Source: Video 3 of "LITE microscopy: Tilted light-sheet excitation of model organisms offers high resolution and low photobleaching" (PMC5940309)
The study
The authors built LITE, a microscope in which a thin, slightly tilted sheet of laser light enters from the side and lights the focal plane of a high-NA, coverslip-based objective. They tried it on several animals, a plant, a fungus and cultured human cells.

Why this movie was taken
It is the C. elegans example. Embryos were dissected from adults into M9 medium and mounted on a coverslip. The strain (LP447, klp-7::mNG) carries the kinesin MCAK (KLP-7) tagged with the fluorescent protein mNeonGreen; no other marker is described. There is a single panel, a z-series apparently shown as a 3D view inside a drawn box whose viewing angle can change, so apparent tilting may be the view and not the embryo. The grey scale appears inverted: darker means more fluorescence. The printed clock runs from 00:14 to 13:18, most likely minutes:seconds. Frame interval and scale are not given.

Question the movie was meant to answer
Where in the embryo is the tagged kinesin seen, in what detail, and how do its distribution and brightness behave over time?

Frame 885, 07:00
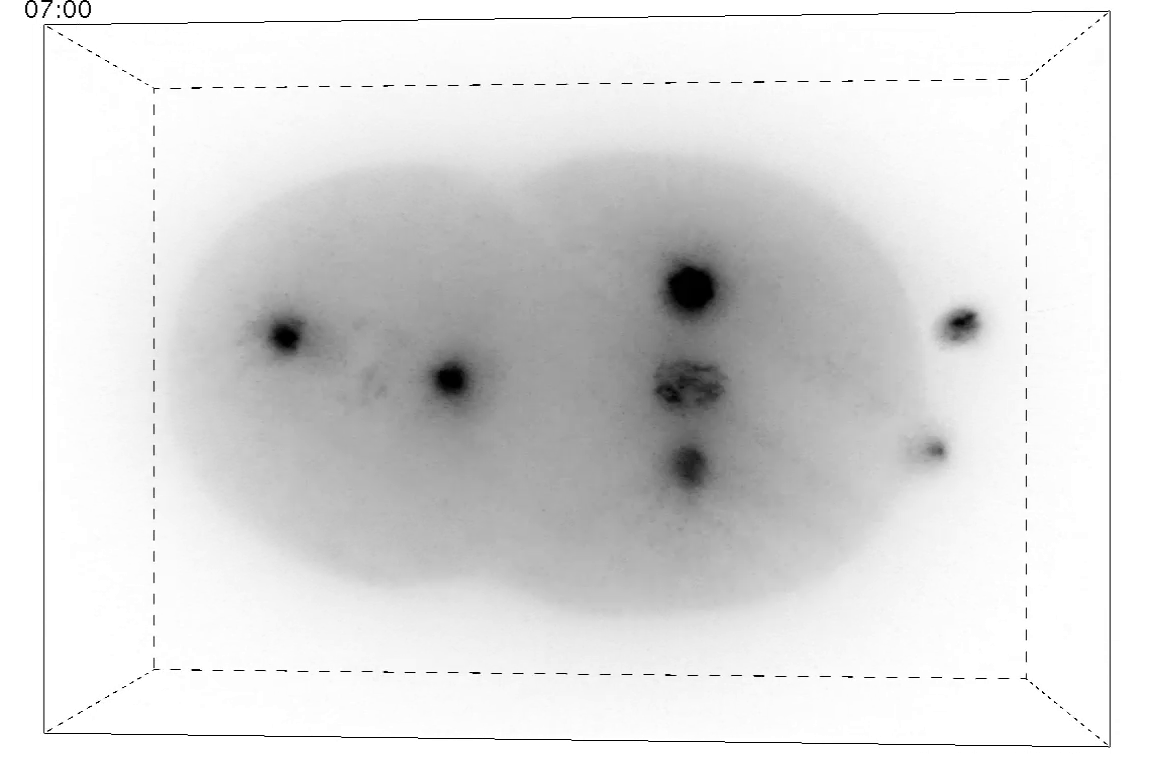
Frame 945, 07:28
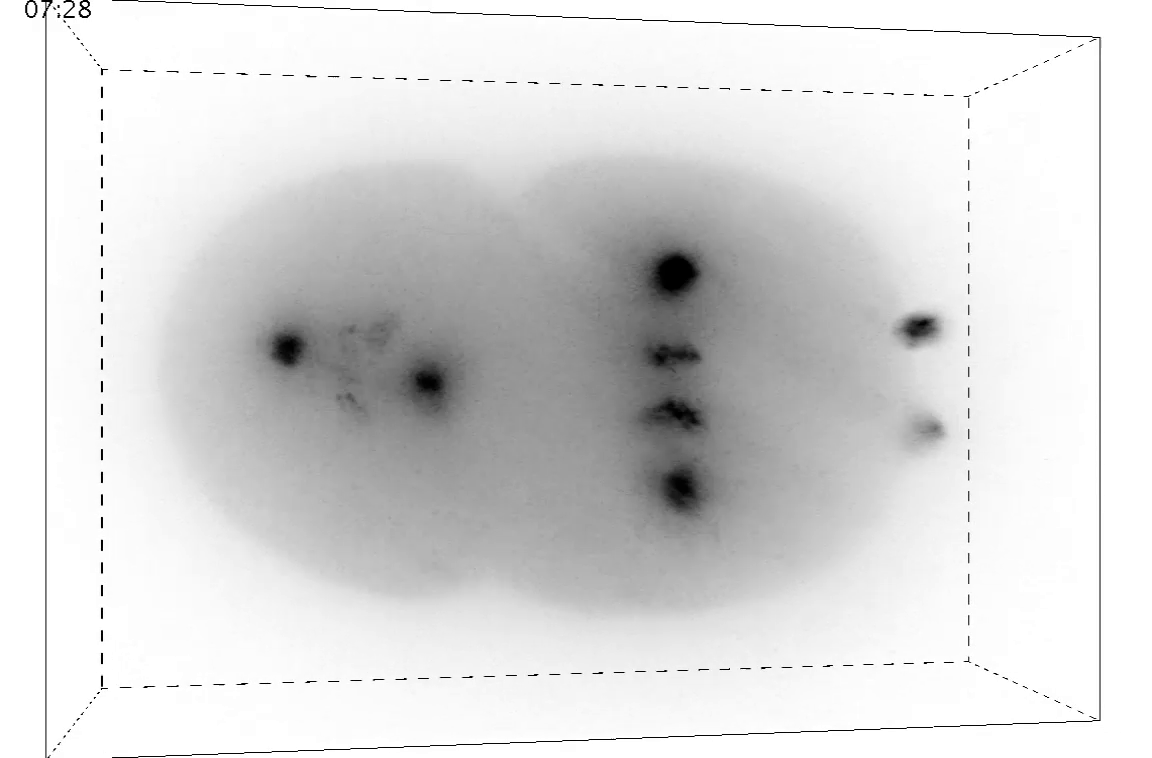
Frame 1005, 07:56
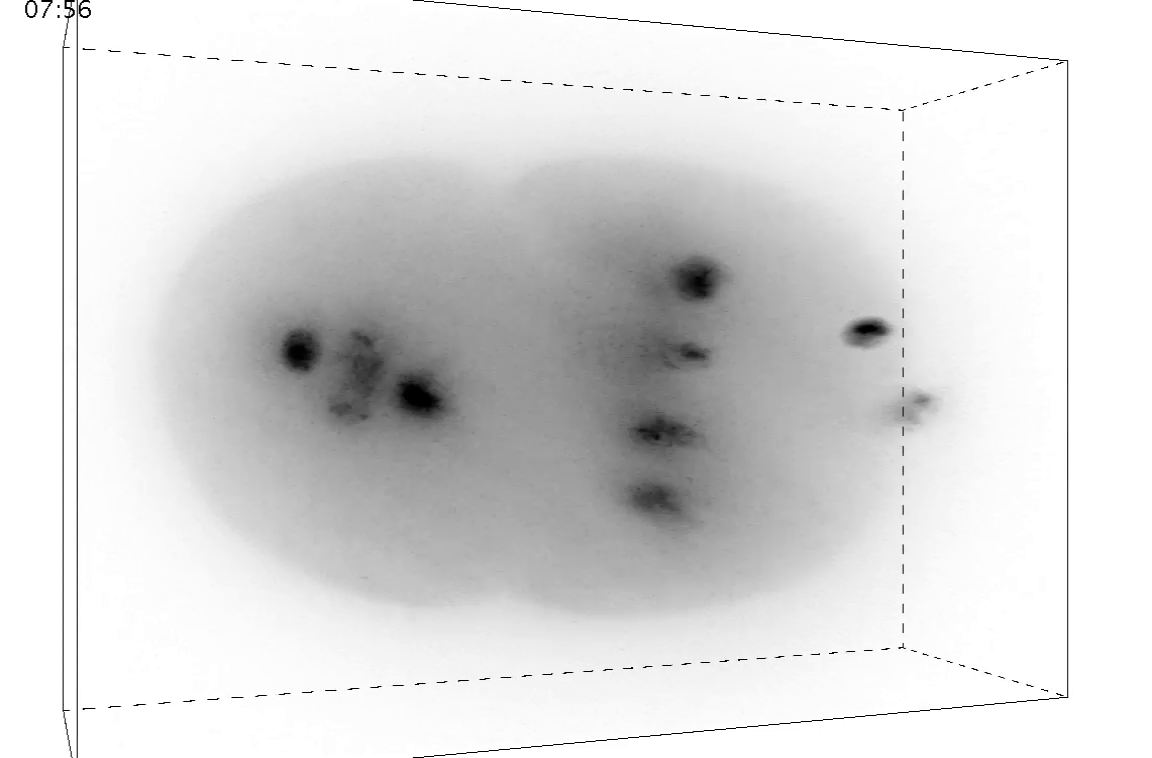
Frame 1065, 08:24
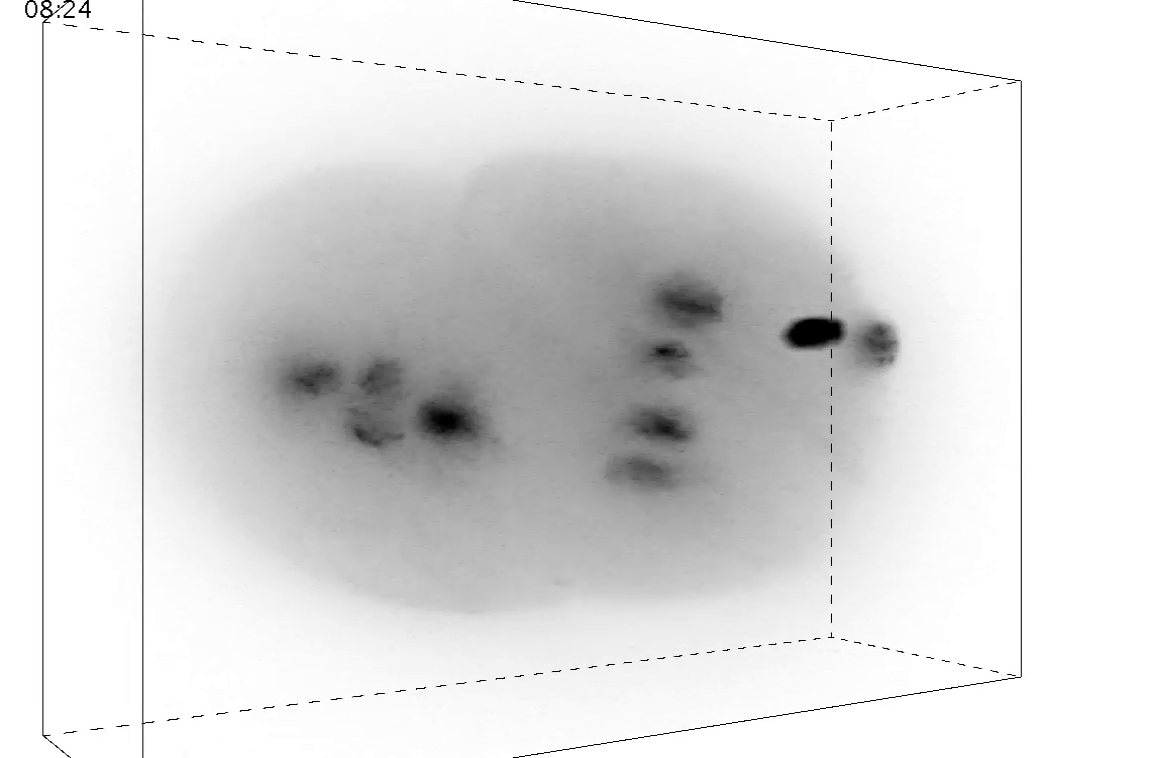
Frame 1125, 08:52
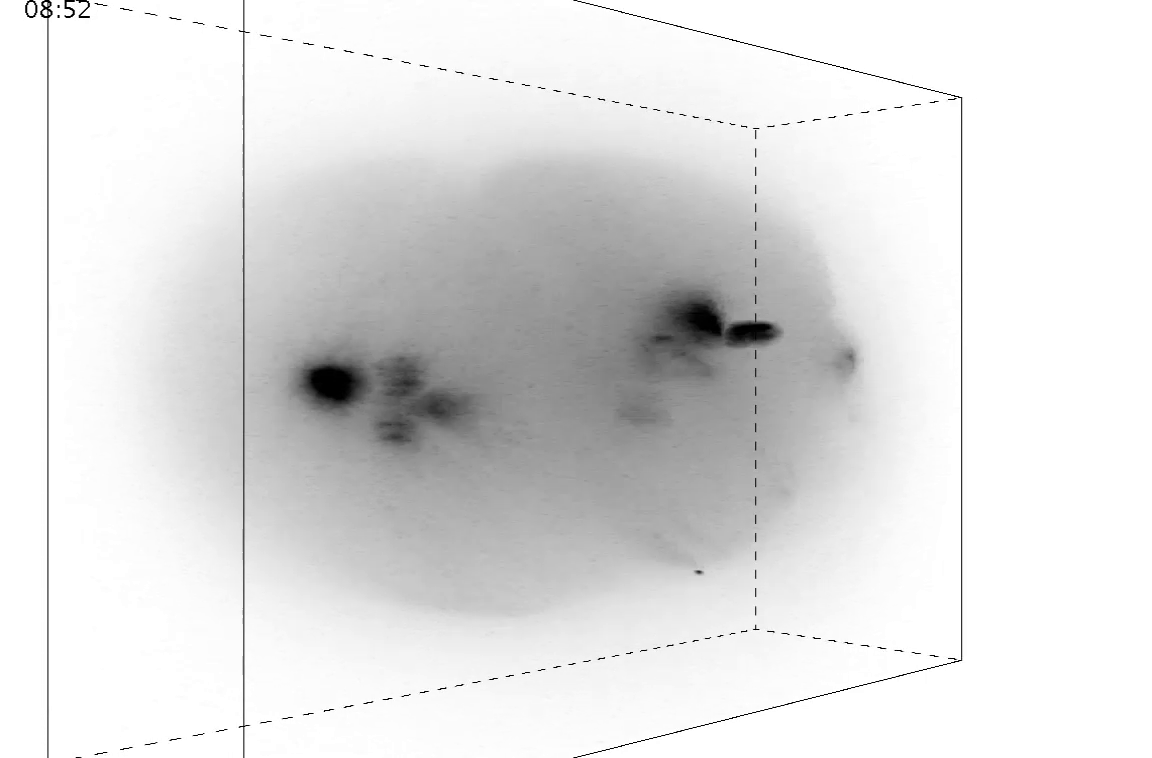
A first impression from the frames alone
The inner polar body makes an out-and-back excursion during AB's division. Seen: the inner polar body keeps one height across the embryo until about 06:30. It then moves toward the side of the outer polar body by roughly a quarter of embryo width by 08:10-08:38, and is back near its starting height by about 10:00. The outer polar body keeps its height throughout, and the view turns about an axis that preserves height, so a turning view does not explain it. The excursion begins near AB metaphase, peaks in late anaphase and reverses around AB telophase. Known: AB rotates in the eggshell and its cortex flows chirally during division. Inference: the polar body may be a passive tracer of a cortical flow or cell rotation that reverses. The notes describe the two legs separately and not as a reversal.

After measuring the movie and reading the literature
Polar body shifts out and back during division
In one worm embryo, a small cast-off polar body on the front cell moved about 8 micrometres sideways as that cell divided and then came back in height, and its two legs fit two different cell movements better than one movement that reverses.

Two tests the mechanism needs could not be run: a cortex or membrane marker, and other embryos. What follows is one polar body in one embryo, from a rendered and clipped stack.

The inner polar body sits against AB, the front cell; the outer one lies outside the cells. The claim is that the inner one moves out and back while AB divides. It does. The drawn box obeys a simple perspective camera with 0.6-pixel error, and each time point is seen from about ten angles, so spots can be placed in three dimensions. Height falls in 6 of 6 steps from 07:00 to 08:24, from about +4.7 to -3.3 micrometres, and rises in 7 of 7 steps to +6.3 at 10:02. The outer polar body varies by only 0.4 micrometres. Where the two overlap on screen they are 15-16 micrometres apart in depth, so they were not exchanged.

It is not a return in three dimensions: by 10:44 the inner body lies well inward of its start. The largest step, 07:56 to 08:10, is about 5 micrometres, coincides with a change in appearance, and brings the spot to the very end of the stack. Its identity there rests on the lack of another candidate.

Does one reversing rotation explain it? The upper AB pole turns overall one way, from about 146 to 57 degrees. While the polar body goes out 5.5 micrometres, that pole moves 1.5 the other way. Relative to mid-spindle, seven earlier positions scatter around the middle (-2.5 to +3.1) and the two later ones lie above +5. So the body seems to shift toward one daughter's side, though most of that shift is the uncertain step. On the way back it moves in the same direction as that daughter's pole, but only loosely: faster until 10:02 (+9.5 against +5.6), then flat while the pole rises 4.6. I therefore favour two movements, surface transfer then carriage, at about even odds; a reversing surface flow is not excluded because no flow was measured.

The ingredients are known. AB shows counter-rotating cortical flow and spindle skew, and, in the nearest paper, the embryo rotates inside a stationary shell. What is left as new is the polar-body track. The source paper shows both polar bodies in Fig. 5A without comment, and the text and supplement passages found do not describe the motion. Singh and Pohl 2014 could not be read. The other movie opened shows no polar bodies. This is a real motion, modest in interest, most likely a new view of known mechanics.

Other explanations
1. One flow or rotation that reverses (first reader): about 20%. For: simplest reading of the height curve; the loose leg 2 match leaves room for the IPB to move on its own. Against: from 07:28 the upper AB pole turns overall one way with no matching out-and-back. No flow was measured, so a reversing cortical flow is not excluded.
2. Identity error at the jump: a different body appears at the clipped stack end while the first fades or leaves: about 15%. For: 5 um step with change of size and darkness at the stack limit. Against: one candidate before and after, accelerating approach (2.8, 1.6, -2.0), smooth track afterwards. Confusion with the AB midbody from 10:16 on is a separate, smaller risk.
3. Furrow ingression or cell shape change moves the IPB: about 12% alone. For: it starts near the division plane, and X drifts inward to about -10 um. Against: at 08:10-08:38 it lies about 5 um off mid-spindle.
4. Turning view, perspective, sample shift or OPB swap: under 3%. Against: camera model, OPB Y SD 0.4 um, 15-16 um depth gap.

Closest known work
Nearest: PMC11194556 (opened at passages). AB and P1 rotate together inside a stationary eggshell around ring formation, with a further late AB cell rotation. Same: AB turning about the long axis with the shell as reference. Left as new: the track of a polar body, including an outward leg opposite to the turn of the AB axis; passages returned mention no polar body.
PMC7394549 (opened at passages): AB counter-rotating cortical flow v_c about -7.0 um/min and spindle skew, about 32 deg in the LR-DV plane when uncompressed. Same: cell and phase. Differs: myosin PIV and spindle angles, no polar-body passage; here the axis turns about 90 deg on clipped data.
PMC10709429 (opened at passages): ring-directed flow and asymmetric AB ring closure; beads on AB obstruct flow and are not tracers.
PMC11581207 (opened at passages): AB blastomeres normally engulf the second polar body; later stages, no motion track in the passages read.
PMC5087666 (opened at passages): AB midbody release and uptake; bears only on late identity.
PMC6803361 (opened at passages): rotational cortical flow under compression; no polar-body motion returned.
Singh and Pohl 2014, Dev Cell: seen only as a citation, not read; it may contain closely related AB observations.

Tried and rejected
Perspective or view turning: rejected. OPB swap: rejected. One reversing AB rotation: not supported by the pole track. Rigid whole-embryo rotation for leg 1: rejected, IPB moves against the upper pole and both P1 poles. My first claim that the IPB crossed from the lower pole's half: withdrawn, it used one scattered value (-2.5 at 07:28) out of seven. Discarded points: OPB at 09:06 and 10:30, IPB at 10:16 and 10:58 (mistracks or poor fits), upper pole at 06:18 and lower pole at 08:24 in the spindle-frame values. Lower AB pole not followed after 08:38, so the spindle frame ends there. Handedness not claimed, since the render may be mirrored. Clock changes from corner pixels were contaminated by box lines; whole-volume changes were used.

